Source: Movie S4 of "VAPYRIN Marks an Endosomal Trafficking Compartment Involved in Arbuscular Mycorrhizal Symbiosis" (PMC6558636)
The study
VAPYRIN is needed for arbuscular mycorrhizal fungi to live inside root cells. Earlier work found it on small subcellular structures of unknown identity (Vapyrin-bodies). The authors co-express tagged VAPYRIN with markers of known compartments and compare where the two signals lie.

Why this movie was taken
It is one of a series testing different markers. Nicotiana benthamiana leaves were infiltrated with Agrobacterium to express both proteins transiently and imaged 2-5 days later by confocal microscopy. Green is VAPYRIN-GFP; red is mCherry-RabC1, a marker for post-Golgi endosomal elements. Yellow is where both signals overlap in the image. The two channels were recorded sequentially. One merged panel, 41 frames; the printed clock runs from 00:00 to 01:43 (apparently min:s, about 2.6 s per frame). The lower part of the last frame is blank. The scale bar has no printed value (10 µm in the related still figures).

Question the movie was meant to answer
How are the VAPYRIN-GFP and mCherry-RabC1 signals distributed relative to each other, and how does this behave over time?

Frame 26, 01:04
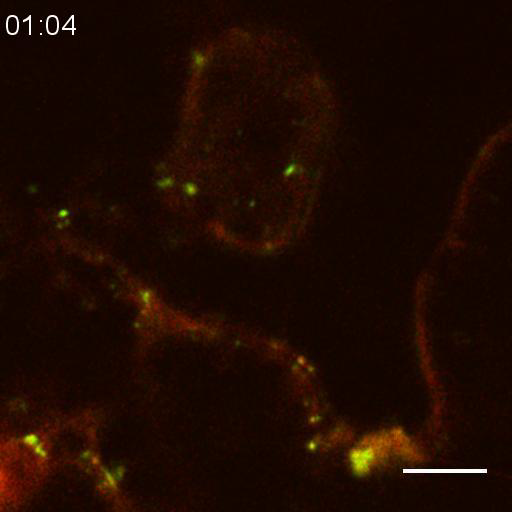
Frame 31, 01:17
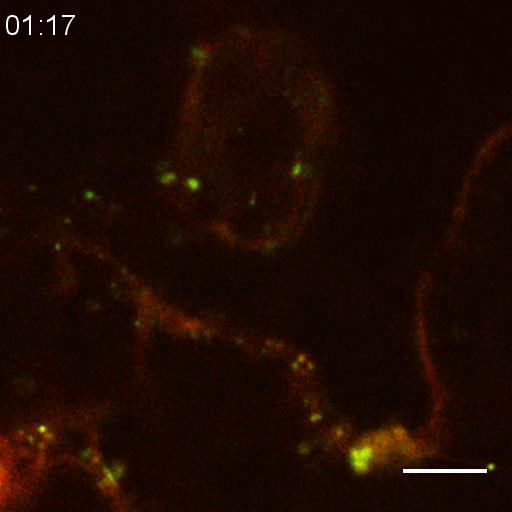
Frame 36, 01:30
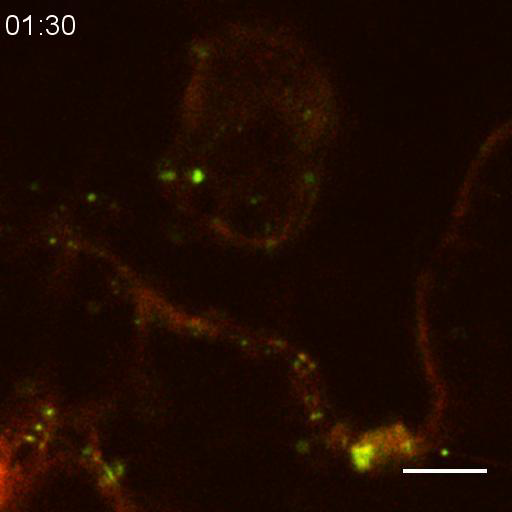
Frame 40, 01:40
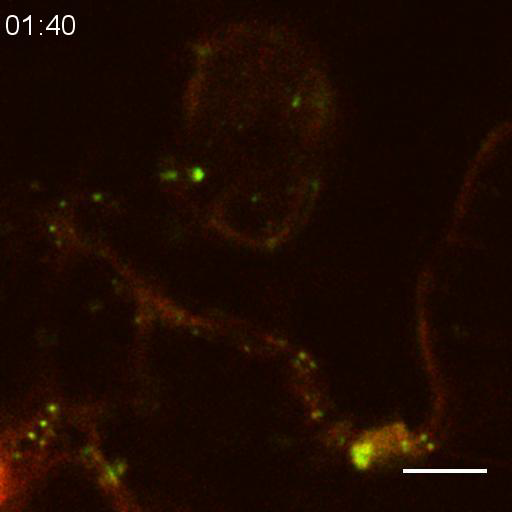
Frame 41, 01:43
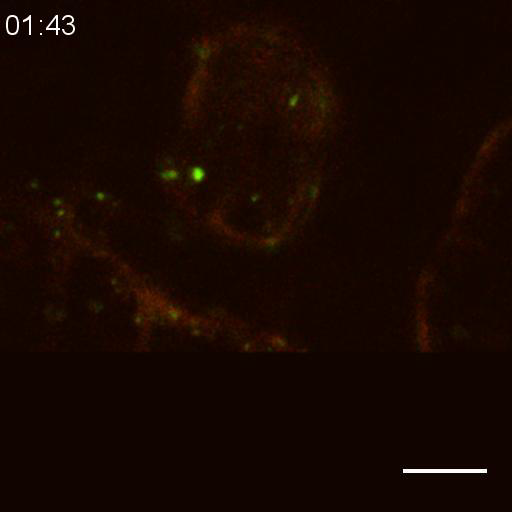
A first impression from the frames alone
VAPYRIN brightens again in the arrested body but RabC1 does not appear to return with it. Seen: the body looks balanced at 00:54, is dimmer and greener by 01:01, then becomes very bright in VAPYRIN at 01:30-01:43 while its RabC1 stays weak. The notes explain the fall by loss of focus, but a return to focus should restore both signals apart from bleaching. Inference: the arrested body may have lost part of its RabC1 for good, by Rab release from the membrane or by losing a RabC1-rich part when the satellite disappeared. Established knowledge: Rabs can leave membranes after GTP hydrolysis. VAPYRIN clipping, mCherry bleaching and exchange for another body between 00:56 and 01:01 are real alternatives.

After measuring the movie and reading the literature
RabC1 mostly returns; a small shortfall is unresolved
In the one body followed, the red RabC1 signal comes back when the green VAPYRIN signal brightens again; most of the greener look is red dye bleaching, though the body ends somewhat greener than most others and the cause of that is untested.

The first reader saw a VAPYRIN-rich body reach the open end of a loop, dim, turn greener and then brighten in green while RabC1 seemed to stay behind. A Rab leaving a body that keeps VAPYRIN would be a change of identity. This is one body in one movie, and no z-stack, unclipped raw data or second RabC1 movie exists, so the cause cannot be tested here.

The dimming and re-brightening are real, and the object can be followed without a jump. The claim that red does not return fails. Viewed alone, the red channel brightens again. Red rises 1.4-fold by simple summing and 1.6-fold when clipping is allowed for; its late level is nearly twice what no return would give. The merged picture hides this because green rises faster and saturates.

How much should have returned? mCherry bleaches steadily here: diffuse loop red halves after frame 13, and red/green falls in 9 of 11 matched spots. Against the one same-loop neighbour that lasts to the end, a clipping-corrected fit finds 92% of the expected ratio, with an interval that includes no loss.

Other measurements speak against a complete return. On unclipped rim pixels, which a simulation shows are not biased by saturation, the body ends at 0.63 of its earlier ratio while all 11 of 11 references end higher, median 0.82. With the loop neighbours the same approach gives 0.77. An injected 25% loss gave 0.71 in the fit-based test, so a loss of that size should show there, and a smaller one may not. I therefore leave a shortfall of about 8-23% open. Differences in bleaching, overlapping sub-bodies and modest Rab loss would each produce it.

At the stop itself the loop neighbours show no extra loss (0.97 and 0.98). A passing green tint at frame 24 reverses by frame 26. The satellite that separated was not clearly richer in RabC1 than the body. Movement in depth could explain the shared fall and return, but fitted width does not clearly grow, so I treat it as a guess. Two bodies of different tint beside each other at frames 5-6 make a composite object a serious alternative.

The paper shows this field before the event and reports stable co-localization without intensity over time. No clear repeat appeared in other movies. Most of the finding is display and bleaching; lasting loss of half or more of the RabC1 is excluded.

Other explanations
1. Change in how many overlapping sub-bodies lie in the plane, about 20%. For: two bodies of different tint lie side by side at frames 5-6 just before the bright object forms; late volume smaller; width not clearly larger when dim. Against: no splitting pair resolved apart from the satellite.
2. Modest real loss of RabC1, by release or gradual exchange, about 12%. For: lowest of 12 in rim ratio; rim quotient 0.89 late against 1.12 in frames 25-31. Against: red returns; Gaussian quotient 0.92 with interval including 1; only one late same-loop reference. Large lasting loss (half or more), about 1%: excluded by the injected-loss control.
3. Loss of a RabC1-rich satellite, about 4%. Against: same-size box in frame 23 gives satellite 0.45 and main body 0.58; the main value is inflated by clipped green, so this shows only that the satellite was not clearly richer.
4. Exchange for another body, about 8%. For: green volume falls to 0.37. Against: continuous position and no incoming body seen.
5. Clipping alone: not sufficient; unclipped frames 25-34 already read about 0.5.

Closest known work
Nearest, PMC6558636 (opened, passages): same movie, persistent VAPYRIN-RabC1 co-localization. Left over: one body's red/green course, and its unexplained small shortfall.
PMC9445082 (opened, passages): static and sometimes mobile VAPYRIN puncta in mycorrhizal roots, no co-localization with tested endomembrane markers; no Rab time course seen.
PMC9188535 (opened, passages): plant Rab review; RABC location listed as unknown; GAPs promote GTP hydrolysis. No single-body loss seen.
PMC8635980 and PMC7239660 (not opened, abstracts): Rab5 to Rab7 change on maturing endosomes in other organisms; the kind of event proposed.

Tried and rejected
Disc red/green: biased about 10% upward early by clipping. Diffuse loop red as bleaching curve: the layer itself changes. Frames 13-16 as baseline: red clipped too. First 15-spot reference set: it contained the left neighbour and clipped, very red and very dim spots, so replaced by 11 matched spots; these still include the left neighbour and mostly lie outside the loop on cytoplasm. First satellite comparison mixed a box with a disc; redone with equal boxes. The narrow 6-px search missed the body itself, so its blanks were worthless; redone at 9 px for movies 3 and 6.

